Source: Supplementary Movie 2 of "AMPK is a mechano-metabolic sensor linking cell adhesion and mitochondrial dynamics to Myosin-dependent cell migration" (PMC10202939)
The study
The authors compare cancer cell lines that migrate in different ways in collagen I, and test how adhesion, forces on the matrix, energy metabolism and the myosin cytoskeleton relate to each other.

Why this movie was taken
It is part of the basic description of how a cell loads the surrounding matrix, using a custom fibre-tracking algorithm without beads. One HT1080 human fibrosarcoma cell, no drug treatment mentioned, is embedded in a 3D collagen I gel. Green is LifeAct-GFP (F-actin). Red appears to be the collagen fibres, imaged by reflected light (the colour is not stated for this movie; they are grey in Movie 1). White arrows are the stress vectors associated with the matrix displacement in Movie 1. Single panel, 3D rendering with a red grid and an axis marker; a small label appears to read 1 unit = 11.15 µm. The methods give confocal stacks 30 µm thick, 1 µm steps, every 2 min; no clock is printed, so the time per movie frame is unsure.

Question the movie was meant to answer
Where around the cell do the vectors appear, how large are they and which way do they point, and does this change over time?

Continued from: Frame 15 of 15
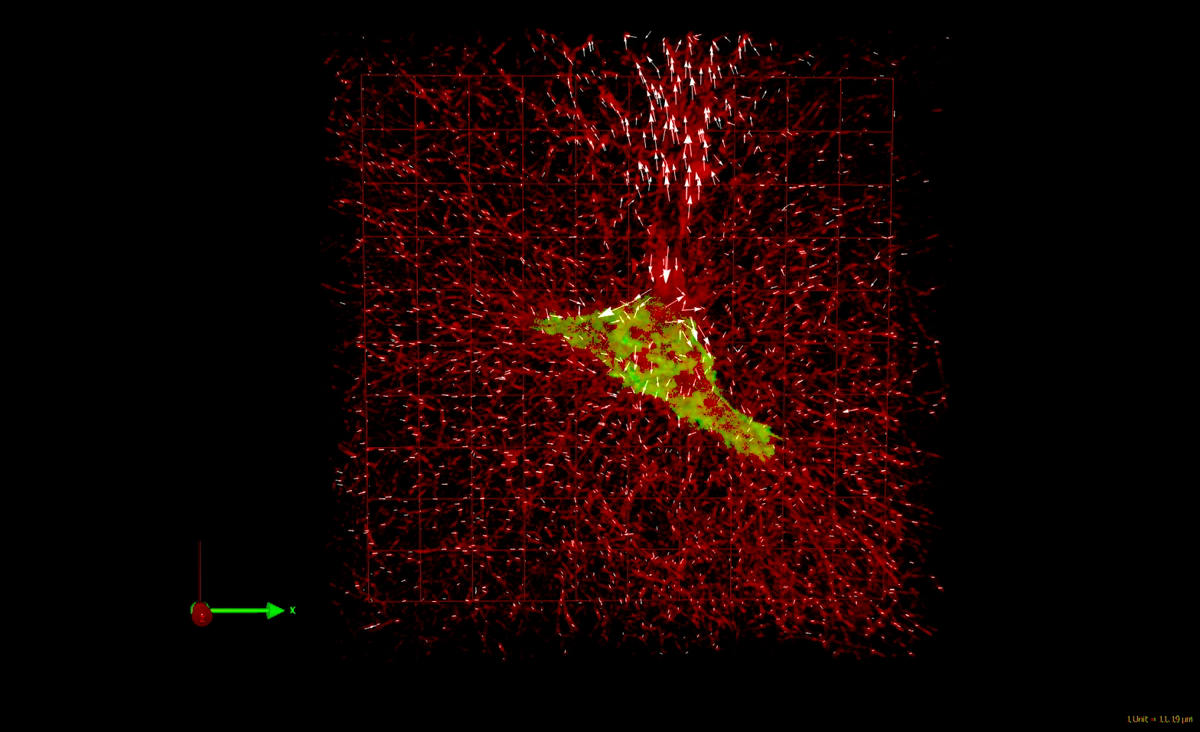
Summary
This HT1080 cell pulls collagen inward through adhesions on two opposed arms and a third corner attached to a dense collagen band; actomyosin contraction is the likely motor. No clock is printed here, but the companion movie of the same cell carries one with 5-min steps, and these 15 frames match its 10 to 80 min. The movie therefore lasts about 70 min.

In frame 1 the cell spans about 70 µm, with large inward vectors at the first arm. By frame 4 (15 min later) these weaken, while fibres beyond the second arm move cellward and the opposite side does not follow. The second arm slides back past its collagen in frame 5, both arms shorten by frame 7 (30 min), and the cell then stays near 54-59 µm. Around frame 10 (45 min), pull concentrates on the band. A nearly parallel field in frame 12 (55 min) is mostly gel drift. In frames 14-15 (65-70 min), the band's far half moves outward by about 4 µm in total while near-half vectors point cellward, so a tensioned bundle has probably yielded. The cell recoils by about 2 µm, then steadies.

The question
The movie answers this partly. Large vectors appear at the arm tips, on the body and along the band, and they change over time. They point inward at the first arm (frames 1 and 8) and mostly cellward beyond the second (frames 1 to 5). In frames 14-15 they point in opposite directions along the band, so loading is not always inward. The longest-ranged late movements follow aligned collagen. The vectors agree best with fibre movement over roughly the neighbouring 15 min. They are nearly absent in frames 9-10 although the fibres remain displaced from their starting positions, so they report recent movement, not accumulated displacement. A quiet field therefore need not mean released tension. Sizes can only be compared by arrow length, because no stress scale is shown. Early convergence from opposite sides supports real traction; drift (clearest in frame 12) and possible tracking errors limit the weaker fields. The depth-coded companion movie also places the first arm and the band at different depths, so this flat view hides part of the loading.

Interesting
1. The collagen band separates lengthwise and thins (frames 14-15). Fibre sliding, tearing, proteolysis or pulling by an unseen cell could cause this. Sliding under load is a proposed basis of lasting change in collagen gels (PMC5635002). The outward motion of the far half is clear; its cause is not. Wider-field imaging, laser cutting of the band and an MMP inhibitor would help separate these.

2. A small LifeAct-positive speck sits at the edge of the band away from the cell and fades over frames 1 to 8, faster than the cell dims. It could be a fragment left by a retracting tail, which would make the band an old migration trail. Confidence is low, since debris could look similar. A membrane marker and earlier imaging would test this.

3. The dense patch ahead of the retracted first arm (frames 4-6) loses about half or more of its excess brightness by frame 10, then stays slightly above background. Some remodelling may therefore be plastic, but most is not retained, and part of the patch may have been the arm itself. In other collagen gels, bundles made by cells persist partly after cytochalasin D, more so the longer they were held (PMC5635002). Confidence is low to moderate. Relaxing the cell with cytochalasin D or blebbistatin, with a membrane marker, would test this.

